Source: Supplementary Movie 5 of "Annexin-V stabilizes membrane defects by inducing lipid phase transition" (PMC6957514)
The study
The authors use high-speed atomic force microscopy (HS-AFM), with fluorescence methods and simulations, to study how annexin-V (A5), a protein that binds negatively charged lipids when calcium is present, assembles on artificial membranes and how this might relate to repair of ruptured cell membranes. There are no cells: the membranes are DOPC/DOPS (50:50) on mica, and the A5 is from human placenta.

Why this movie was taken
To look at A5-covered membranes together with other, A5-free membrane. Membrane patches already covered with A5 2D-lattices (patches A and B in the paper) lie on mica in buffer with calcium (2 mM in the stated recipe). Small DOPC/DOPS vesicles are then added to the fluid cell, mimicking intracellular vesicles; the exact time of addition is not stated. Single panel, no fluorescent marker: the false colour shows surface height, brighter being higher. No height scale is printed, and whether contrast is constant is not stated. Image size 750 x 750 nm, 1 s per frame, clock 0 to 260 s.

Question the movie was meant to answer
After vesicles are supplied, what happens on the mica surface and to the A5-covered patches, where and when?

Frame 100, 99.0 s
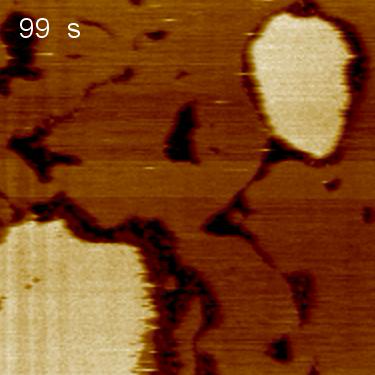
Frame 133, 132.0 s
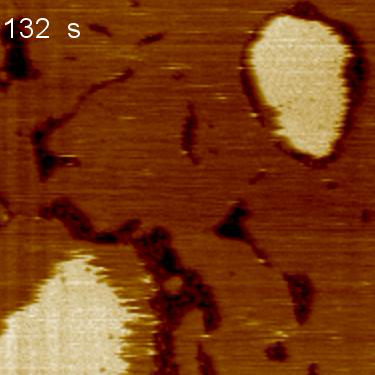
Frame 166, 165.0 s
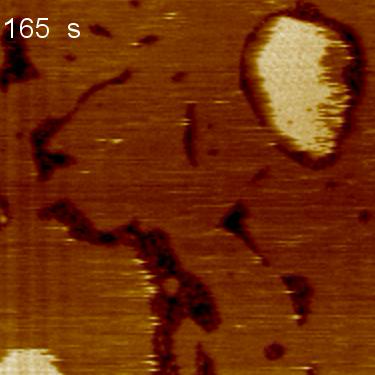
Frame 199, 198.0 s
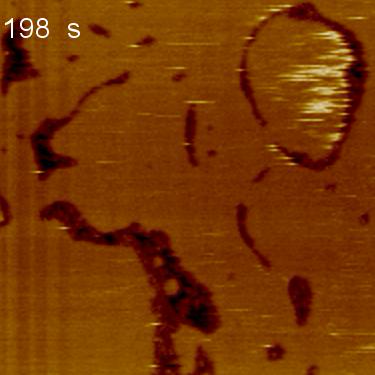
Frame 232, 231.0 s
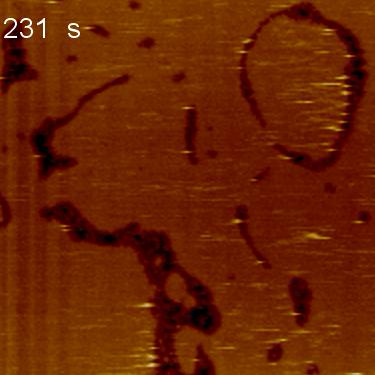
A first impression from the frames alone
Both annexin lattices dissolve from lipid contacts while their membrane stays behind. Frames: the larger island's coat starts to go at about 102-104 s beside the neck that crosses its moat. The smaller coat opens first at 132 s beside its only clear bridge. The vacated lipid ends level with the A5-free sheet, inside the old moat outline. Established: A5 needs calcium and PS, and 2D crystals need a minimum density. Inference: joining bare PS membrane drains A5 sideways below that density. If so, a calcium-held crystal is reversible within tens of seconds simply by adding connected membrane, which matters for how a repair patch would be cleared or fail.

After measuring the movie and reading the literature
Annexin coats come off after membranes join
In one recording, two of two annexin-coated membrane islands lost their whole visible coat after touching a fresh uncoated sheet, one within seconds and one after about 55 seconds, while the lipid underneath stayed; the source paper already reports this, and the cause is untested.

What would prove the first reader's mechanism cannot be tested here: no opened movie has labelled A5, PS-free vesicles, a buffer-only injection or an island kept unjoined. The evidence is two islands in one recording.

Annexin-V forms a crystal on PS membrane when calcium is present. Two coated islands sit on mica while added vesicles build an uncoated bilayer around them. The first reader saw both coats dissolve from their lipid contacts, leaving the lipid, and proposed that A5 drains sideways until the crystal cannot exist.

The loss is real in 2 of 2 islands. The large coat reaches half its area at 133 s, the small at 181 s, and both vanish from view. The vacated surface lies level with the new sheet, and the small island's moat stays, so protein left and lipid remained. While the large coat lost about 1,100 nm2 per second, the small one, in the same bath under the same tip, hardly changed. A sudden calcium drop or general imaging effect is unlikely to do that.

Prompt loss after contact holds for only 1 of 2. The large island's neck appears at 98 s and loss follows, though a front also enters from the left border. The small island shows no resolved gap from about 76 s, yet holds until 130-132 s. Distance from the contact predicts loss time poorly.

Far edges fray near each opening: 97 s in the large island's main band, 132 s in the small island. That suits a shared mobile pool running down. But other large-island rows fray from 93 s, before the neck is visible, and the small island loses specks of edge from 118 s. Fraying also lies along the scan axis. A bath-wide loss of A5 may therefore contribute.

Published values make drainage plausible: trimers diffuse at about 0.8 um2/s and assemble above about 500 per um2. Yet spreading over the visible membrane alone leaves roughly six times that (inference), so A5 must also leave the field or the surface. In Movie 1, bare membrane on one isolated patch does not dissolve a lattice.

The source paper already reports contact sites, delay, dissociation into mobile A5, lasting gaps and an area plot (Fig. 7), and explains the delay by slow lipid entry into a gel-like patch. It is the nearest known work. What remains is an untested mechanism, from a recording whose clock disagrees with the figure.

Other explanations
1. Lipid exchange (the paper's emphasis), about 25%: fluid lipid enters the ordered patch at the contact and loosens it. For: explains the small island's lag. Against: far edges fray without a visible front arriving. It may open the contact, with drainage following. No test in the movies separates the two.

2. A5 lost to solution, suspended vesicles or new PS membrane, a bath-wide sink, about 18% as main cause. For: in-field dilution falls short; edge fraying and slow edge loss precede the visible openings. Against: the small coat keeps about 41,000 nm2 until about 128 s in the same bath, though a different edge or size could delay it.

3. Calcium drop on injection, about 4%. Vesicles were made in 2 mM calcium buffer, and coats stayed 65-95 s after scanning recovered. Calcium was not measured.

4. Tip force or scanning, about 3% as cause. Right-edge fraying lies along the fast-scan direction and may be exaggerated, but the two islands go at different times under the same tip. No movie varies the force.

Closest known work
Nearest: PMC6957514, the source (opened): same movie, contact, lag, dissociation, mobile A5, remaining gaps. Left over as new: only an untested mechanism (A5 drainage) and the timing comparison of two islands.

PMC6255864 (opened in passages): A5 on DOPC/DOPS, trimer diffusion about 0.8 um2/s, critical density 400-600 trimers/um2 before lattice forms. Same density rule; in the passages read, density is set by calcium or bulk A5, not by joining bare membrane.

PMC9778525 (opened by search words): 2D crystal stability and the N-terminus; non-p6 trimers leave when calcium falls; no joining of membranes in the passage found.

PMC8217563 (opened in passages): lattice growth on separate patches; no joining or dissolution in the passages found.

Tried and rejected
- Loss as a front spreading from the bridge: correlation with distance 0.42 and 0.07.
- Contact as a prompt trigger: holds for 1 of 2 islands.
- Dilution within the field alone: about 6-fold short.
- Membrane spreading under the lost coat: ring area does not grow.
- Drift, duplicated frames and contrast changes as cause: not supported.
- Far-edge fraying as an exact clock for the opening: one row band starts at 93 s, before the neck.
- Two literature searches for lattice loss on joining bare membrane found no closer paper than the source.

